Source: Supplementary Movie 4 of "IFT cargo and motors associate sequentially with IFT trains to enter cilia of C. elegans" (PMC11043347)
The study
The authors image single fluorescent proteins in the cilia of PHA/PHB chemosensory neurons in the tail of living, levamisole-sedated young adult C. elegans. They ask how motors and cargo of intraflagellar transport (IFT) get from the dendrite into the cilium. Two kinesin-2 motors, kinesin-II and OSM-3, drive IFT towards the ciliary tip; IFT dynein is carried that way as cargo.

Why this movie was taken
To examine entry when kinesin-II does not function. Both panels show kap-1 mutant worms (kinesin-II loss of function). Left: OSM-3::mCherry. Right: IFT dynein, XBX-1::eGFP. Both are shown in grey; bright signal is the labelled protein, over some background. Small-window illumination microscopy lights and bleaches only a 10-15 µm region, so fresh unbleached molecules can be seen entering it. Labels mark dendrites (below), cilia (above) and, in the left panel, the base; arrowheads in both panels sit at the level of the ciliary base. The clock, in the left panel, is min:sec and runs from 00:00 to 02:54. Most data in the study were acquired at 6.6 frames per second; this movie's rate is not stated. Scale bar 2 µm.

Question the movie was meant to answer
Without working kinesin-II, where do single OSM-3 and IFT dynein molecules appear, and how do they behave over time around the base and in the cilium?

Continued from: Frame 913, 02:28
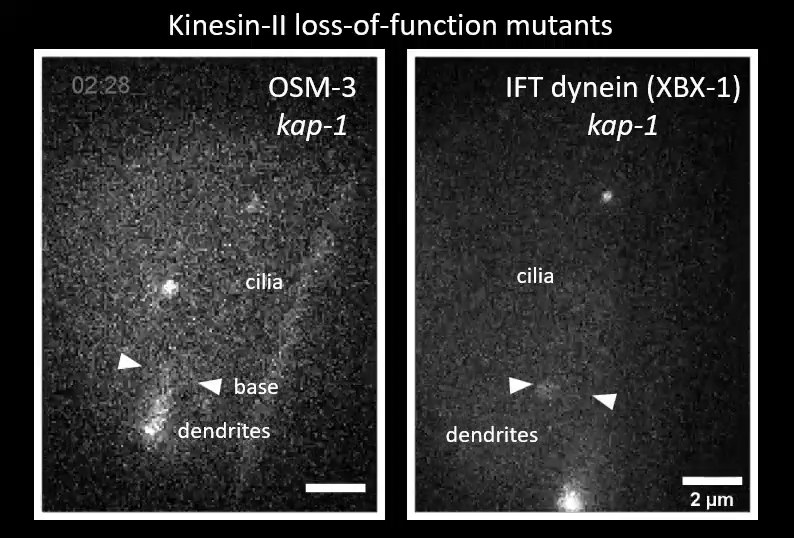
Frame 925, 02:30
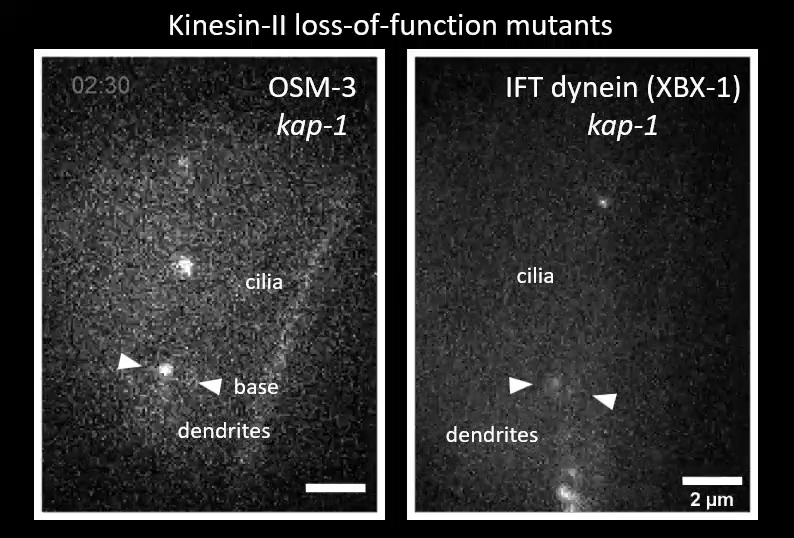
Without kinesin-II, the base again collects OSM-3 from the dendrite. The patch 1-2 µm below reaches the base within about 0.3 s, brightens there by 02:29, then tightens into a spot that dims but stays put to 02:30. The spread seems fast for a walking motor, favouring diffusion followed by capture, although bleaching of the lower molecules would sharpen the pattern. No OSM-3 visibly leaves the base.

The bright OSM-3 spot level with the middle of the cilia shifts by nearly a micrometre and then stops, but it lies about 0.8 µm to the side of the nearest cilium. It is probably in another structure, so it reveals nothing about where motors pause in these cilia.

The distant dynein proves to hold at least two molecules or groups: one stays, drifting slightly baseward, while the other separates around 02:29 and moves baseward at roughly 1 µm/s, dimming. This looks like dynein starting its own return. Earlier single-molecule work found that IFT dynein can turn back anywhere along the cilium (PMC5331336). A dendritic dynein comes within about 1.3 µm of the base, then is lost while the bases stay faint, so supply still does not ensure loading.

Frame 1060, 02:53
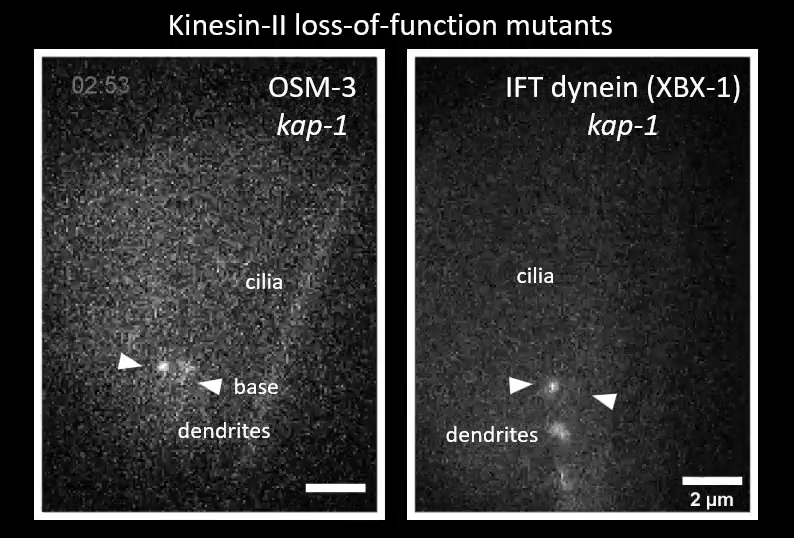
IFT dynein docks at the ciliary entrance in separate, short stays. One base holds dynein from about 02:40 to 02:43 and again from 02:44 to 02:46, is dark for most of 02:47-02:50, and is occupied again by 02:51. So this is one capture site used repeatedly, not one stalled molecule. The cilia are not empty of dynein: the two distant molecules seen at 02:30 travel baseward one after the other, the first slowing near 2 µm by 02:32, and a fresh dynein sits about 5.9 µm out at 02:49-02:50. Its entry was not seen. More dynein lies 1.5-4 µm down the dendrite.

OSM-3 shows how variable entry is. At one base a molecule docks at 02:32, creeps for about 4 s, then runs at about 1 µm/s to 5 µm by 02:40. At the other, a spot that docks at 02:33 has moved only about half a micrometre 8 s later. OSM-3 runs from near that place to over 4 µm by 02:46, and another advances from 1 µm to over 3 µm by 02:52. Farther out, OSM-3 hovers between 6 and 7 µm until about 02:36, then two spots move baseward in turn, so motors at the outer end are returning instead of staying paused. By 02:53 both bases hold OSM-3 again.

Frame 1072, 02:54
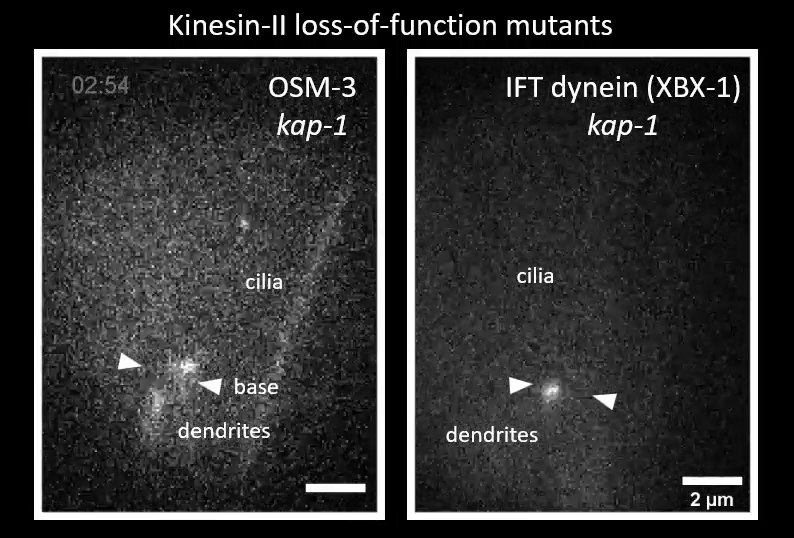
Dendritic IFT dynein now appears to join the pool at the ciliary entrance. The base spot dims and blurs, then brightens and broadens as dynein disappears from about 1.5 µm below. Another dynein spot then lies about 1 µm below. By 02:54 the dendrite is nearly clear and a larger, brighter pool sits at the base. This fits the repeated capture seen just before, although bleaching could also clear the dendrite. No dynein shows in the cilia in these last two seconds, too short a time to judge how often it crosses.

OSM-3 turns over faster: its bright base spot vanishes, the neighbouring base brightens, and fresh motor gathers 1-2 µm below the cleared base. The OSM-3 already past the transition zone continues outward, from about 3.4 to 5.5 µm at roughly 1 µm/s, steady enough to be one self-propelled molecule. The movie ends with OSM-3 on its way along a cilium and both motors reloading at the bases.

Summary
Dendrites supply motors to the ciliary bases, where motors are captured before crossing the transition zone. In wild type, earlier work shows kinesin-II carrying trains through this region. Here, without it, supply, capture and entry all persist. OSM-3 docks at a base, creeps through the first micrometre at about 0.2-0.3 µm/s in most measured cases, then runs tipward at about 1-1.5 µm/s. Clear examples start at 00:03, 00:45, 01:00, 01:28, 01:50 and 02:32, and several reach about 7 µm, near where the visible cilia end. Other OSM-3 moves baseward (00:03, 00:18, 01:33, 02:37), consistent with dynein-driven return.

IFT dynein keeps arriving in the dendrite, with irregular back-and-forth steps that fit the diffusion reported there (PMC11970479). It docks at the bases for one to several seconds and travels outward too (00:22, 00:48, 01:04, 01:20-01:24, 01:34). Dynein also returns on its own (00:51, 01:20, 02:19-02:23, 02:29-02:32). Bleaching hides older molecules, so dim cilia need not be empty.

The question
The movie answers most of it. Both motors appear in the dendrite, at the base and inside the cilium, so kinesin-II is not absolutely required for either to enter. OSM-3 can be followed from its docking place at the base into the cilium more than once. Dynein can be followed from close to the base to nearly 5 µm (01:20-01:24), probably carried by OSM-3, although the two motors are not seen together. The step from diffusing in the dendrite to docking is too fast to follow reliably for single molecules. The study's wild-type movie shows similar docking and acceleration, but just past the base its OSM-3 runs at roughly 0.4-0.8 µm/s, against about 1-1.8 µm/s here. That fits loss of the slower kinesin-II, though few tracks were compared. These movies do not measure how often entry succeeds, so inefficient dynein entry is not shown.

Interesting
OSM-3 waits very different times near the base: one creeps for about 4 s before running (00:45), another moves only half a micrometre in 8 s (02:33-02:41). Without kinesin-II, some trains may start with too few OSM-3 motors. Confidence is low; counting OSM-3 per train with a second IFT label would test it.

Dynein occupies one base repeatedly between 02:40 and 02:54, with dark gaps, and brightens as dendritic dynein disappears. The base may have a docking site, perhaps assembling trains, that does not need kinesin-II. Confidence is moderate. Imaging dynein with an IFT-train protein, or in transition-fibre mutants, would test it.

Near 01:28 a dynein comes in, stops about 0.9 µm beyond the base for over 2 s, and at 01:34 a spot just beyond that place heads out again. Dynein may be recycled onto outgoing trains without leaving the cilium; earlier work saw such return-to-outward switches only rarely (PMC5331336). Confidence is low, since the link spans a jump; faster imaging would help.

